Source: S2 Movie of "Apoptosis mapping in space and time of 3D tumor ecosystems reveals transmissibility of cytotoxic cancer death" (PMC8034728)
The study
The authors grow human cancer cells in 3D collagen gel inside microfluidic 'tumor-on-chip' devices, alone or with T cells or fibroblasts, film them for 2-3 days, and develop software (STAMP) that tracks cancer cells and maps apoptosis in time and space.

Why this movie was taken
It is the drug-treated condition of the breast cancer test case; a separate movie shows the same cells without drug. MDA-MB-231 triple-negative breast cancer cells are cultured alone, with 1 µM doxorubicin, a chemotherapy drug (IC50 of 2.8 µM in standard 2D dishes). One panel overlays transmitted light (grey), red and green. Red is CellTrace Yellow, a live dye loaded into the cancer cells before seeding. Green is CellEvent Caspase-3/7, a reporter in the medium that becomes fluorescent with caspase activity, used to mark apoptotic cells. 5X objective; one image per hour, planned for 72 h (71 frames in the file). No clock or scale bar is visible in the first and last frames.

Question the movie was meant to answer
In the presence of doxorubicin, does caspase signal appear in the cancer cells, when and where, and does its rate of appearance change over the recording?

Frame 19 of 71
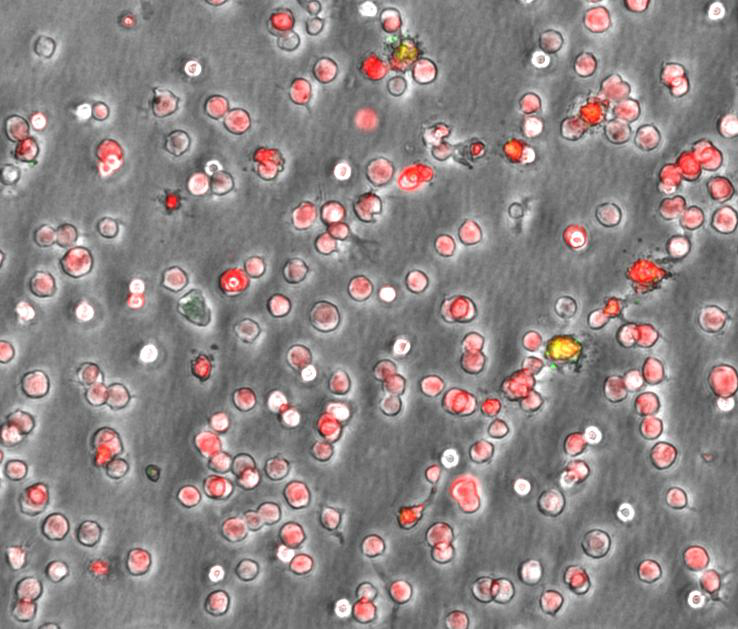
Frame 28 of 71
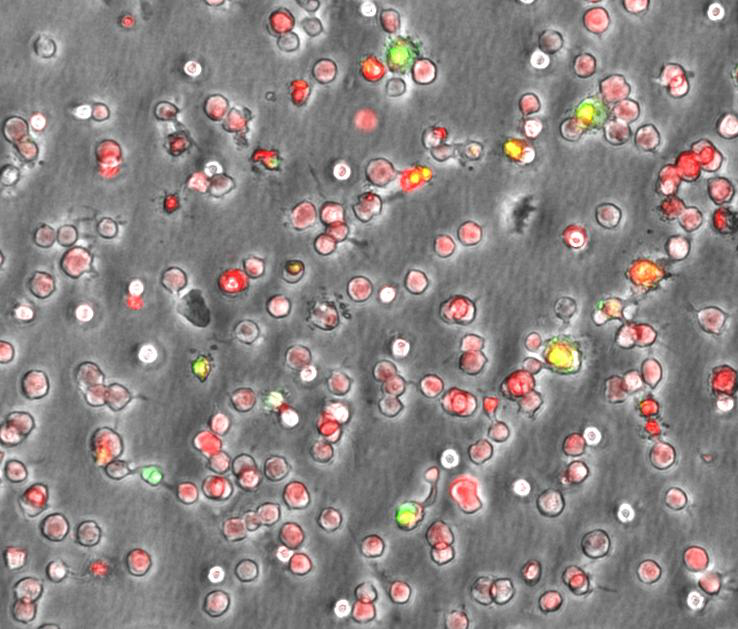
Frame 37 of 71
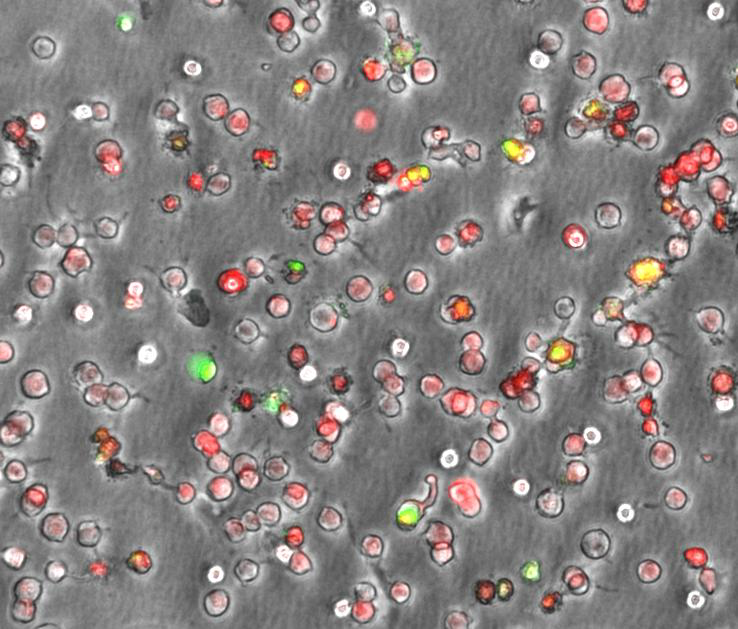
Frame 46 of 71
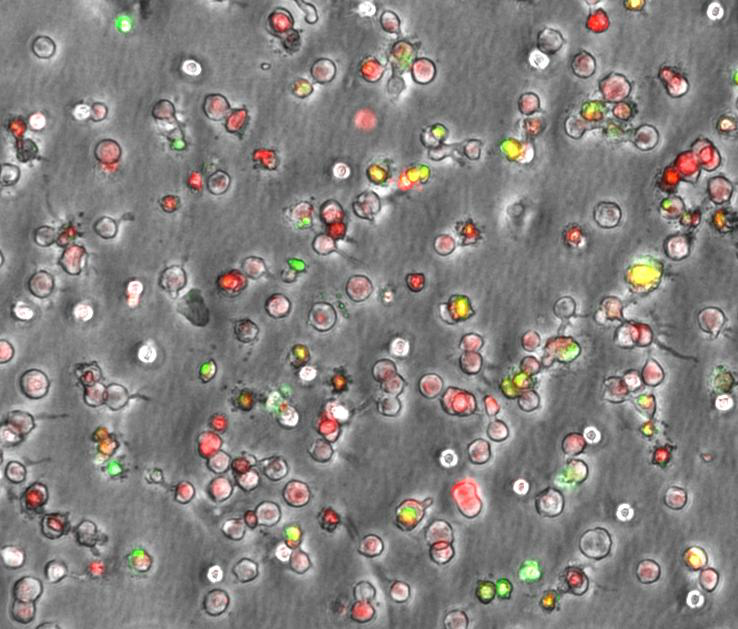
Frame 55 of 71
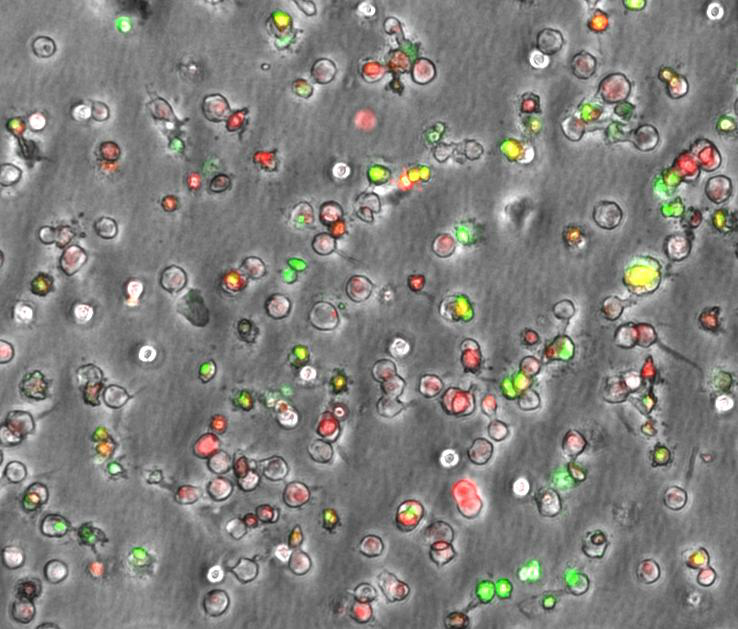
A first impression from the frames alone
Blebbing cells round up again, with different later fates. Seen, as tracked in the notes: both bleb around frames 26-28 and re-round; the central cell then stays intact and CellEvent-negative to the end, while the upper-left one shrinks at about frame 46. Inference: reversal of early apoptosis, exit from an abnormal mitosis, or transient contractility could explain this. Blebbing is therefore not a safe death marker here.

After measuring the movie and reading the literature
Blebbing cells that re-round, perhaps after abnormal division
Two drug-treated breast cancer cells bubbled and became round again, and only one stayed intact; similar brief episodes, often with the cell pinching into lobes, occur in the no-drug movie, so abnormal division is a likely but untested cause for at least one of the two, and rescue from death need not be invoked.

What is missing comes first: there is no chromatin label and only one frame per hour, so mitosis, failed division and engulfment are inferences here. Counts were made by eye and not blinded.

Both cells did bleb and re-round. The upper-left cell blebs in one frame (28), is round for about eleven hours and shrinks from frame 40, not 46. The central cell blebs and sheds fragments over frames 26-28 and is intact at frame 71. It was not wholly caspase-negative: its rim was weakly green in frames 31-36 and a shed fragment became green later. Its dye also roughly halved, and the remainder became a spot that moved inside the outline and faded.

Across the six such events found in this movie, three cells collapsed or shrank within about 17 hours. Re-rounding after a bleb is therefore often temporary under drug.

The no-drug movie suggests an ordinary cause. I picked 27 events there: smooth cells became lobed for one frame, then returned to one outline, except at least one that stayed as two halves. Dye became less concentrated centrally just before the event in 19 of 23 measurable cases, but not in 26 control cells taken at one fixed frame. The upper-left cell shows this change too. Loss of the nuclear boundary at mitosis would explain it. Against this, the six treated events show no such change as a group (3 of 6, p=0.69), and the central cell shows none. Mitosis is thus likely for the upper-left cell and uncertain for the central one, where two cells in one outline, one dying, fits at least as well. Another outline in this movie first shows a partition, then one half dies.

Later caspase signal was absent in 21 of 27 untreated events and in 20 of 26 control cells. So in this field these selected episodes did not mark death more than chance. Because they were chosen for re-rounding, they say nothing about the fate of all blebbing cells. Events look scarcer with doxorubicin in both movie pairs, but with one field per condition and a detector that missed half the treated events, that is only a lead.

The text and figures read, including Fig 2 for this experiment, do not describe this; the CAF figure was not opened. Blebbing and failure during division are known, as is division in confining collagen. This is a further case of known behaviour, with the cause untested.

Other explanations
1. Two cells in one outline, one dies and is partly engulfed. For: dye halves, green fragments, mobile fading red spot; another S2 outline (595,545) shows a partition at frames 44-46 and then death of one half. Against: one outline beforehand; uptake itself not shown. About 0.4 for the central cell, 0.05 for the upper-left cell.
2. Reversal of early apoptosis (anastasis). For: drug, blebs, transient green at the central cell's rim; 3 of 6 S2 cells die soon after, so a stress response is plausible. Against: similar events without drug, often lobed; no green at the upper-left bleb. About 0.15 for the central cell, 0.1 for the upper-left cell. Not excluded.
3. Transient contractility outside mitosis. For: brief, reversible, can recur at one position; no dye dip in S2 as a group. Against: lobed shapes and dye change in 19 of 23 S1 events. About 0.1 for the central cell, 0.15 for the upper-left cell.
4. Swap, focus or drift artefact. Against: stationary cells with sharp neighbours. About 0.03.
5. Light or dye damage as the cause of failed division. Untested; the dye and imaging protocol are shared by the study.

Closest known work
Nearest OPENED (by keyword passages, not in full):
- PMC8065111: in HeLa, blebs form at anaphase poles, and a furrow can be destabilised and cytokinesis fail when pressure is unequal. Same: blebbing as part of division, and failure. Differs: no collagen or drug.
- PMC7887597: single cancer cells dividing in collagen push on the matrix to elongate. Same: division in confining collagen. Differs: passages returned do not describe return to one outline.

Seen as abstract openings only:
- PMC3382600: confinement increases asymmetric and multi-daughter division; probably the closest in kind.
- PMC4891019, PMC6721694: cytokinesis regression and multipolar division.
- PMC6170572, PMC5655817: anastasis.
- PMC3409234: engulfment of neighbours in breast cancer cells.

Left as new: only that 27 such episodes can be picked out in one untreated MDA-MB-231 collagen movie, and one treated cell that stays intact after shedding caspase-positive fragments.

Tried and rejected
A whole-grid detector gave many edge and motion hits and was replaced by a cell-centred one. That one found 3 of the 6 S2 events, (237,121), (44,47) and (428,385); the central cell was found by the grid detector only, and (198,186) and (165,273) were added by eye. Its sensitivity in S1 is unknown. Candidate totals (81 in S1, 31 in S2, 135 in S5, 63 in S6) include many false hits, so no rate ratio is claimed. Only the top 48 of S1, S5 and S6 were viewed. Other upper-left candidates, near (178,143) and (16,130), die without recovery. The central-cell radius at frames 37-39 (18 px) was a tracing error. My earlier statement that each cell has one event is withdrawn. Enlargement of S1 cells after the event is visible in a check but was not measured. Not done: blinded counts, S3/S4, Fig 1 and the CAF figure.

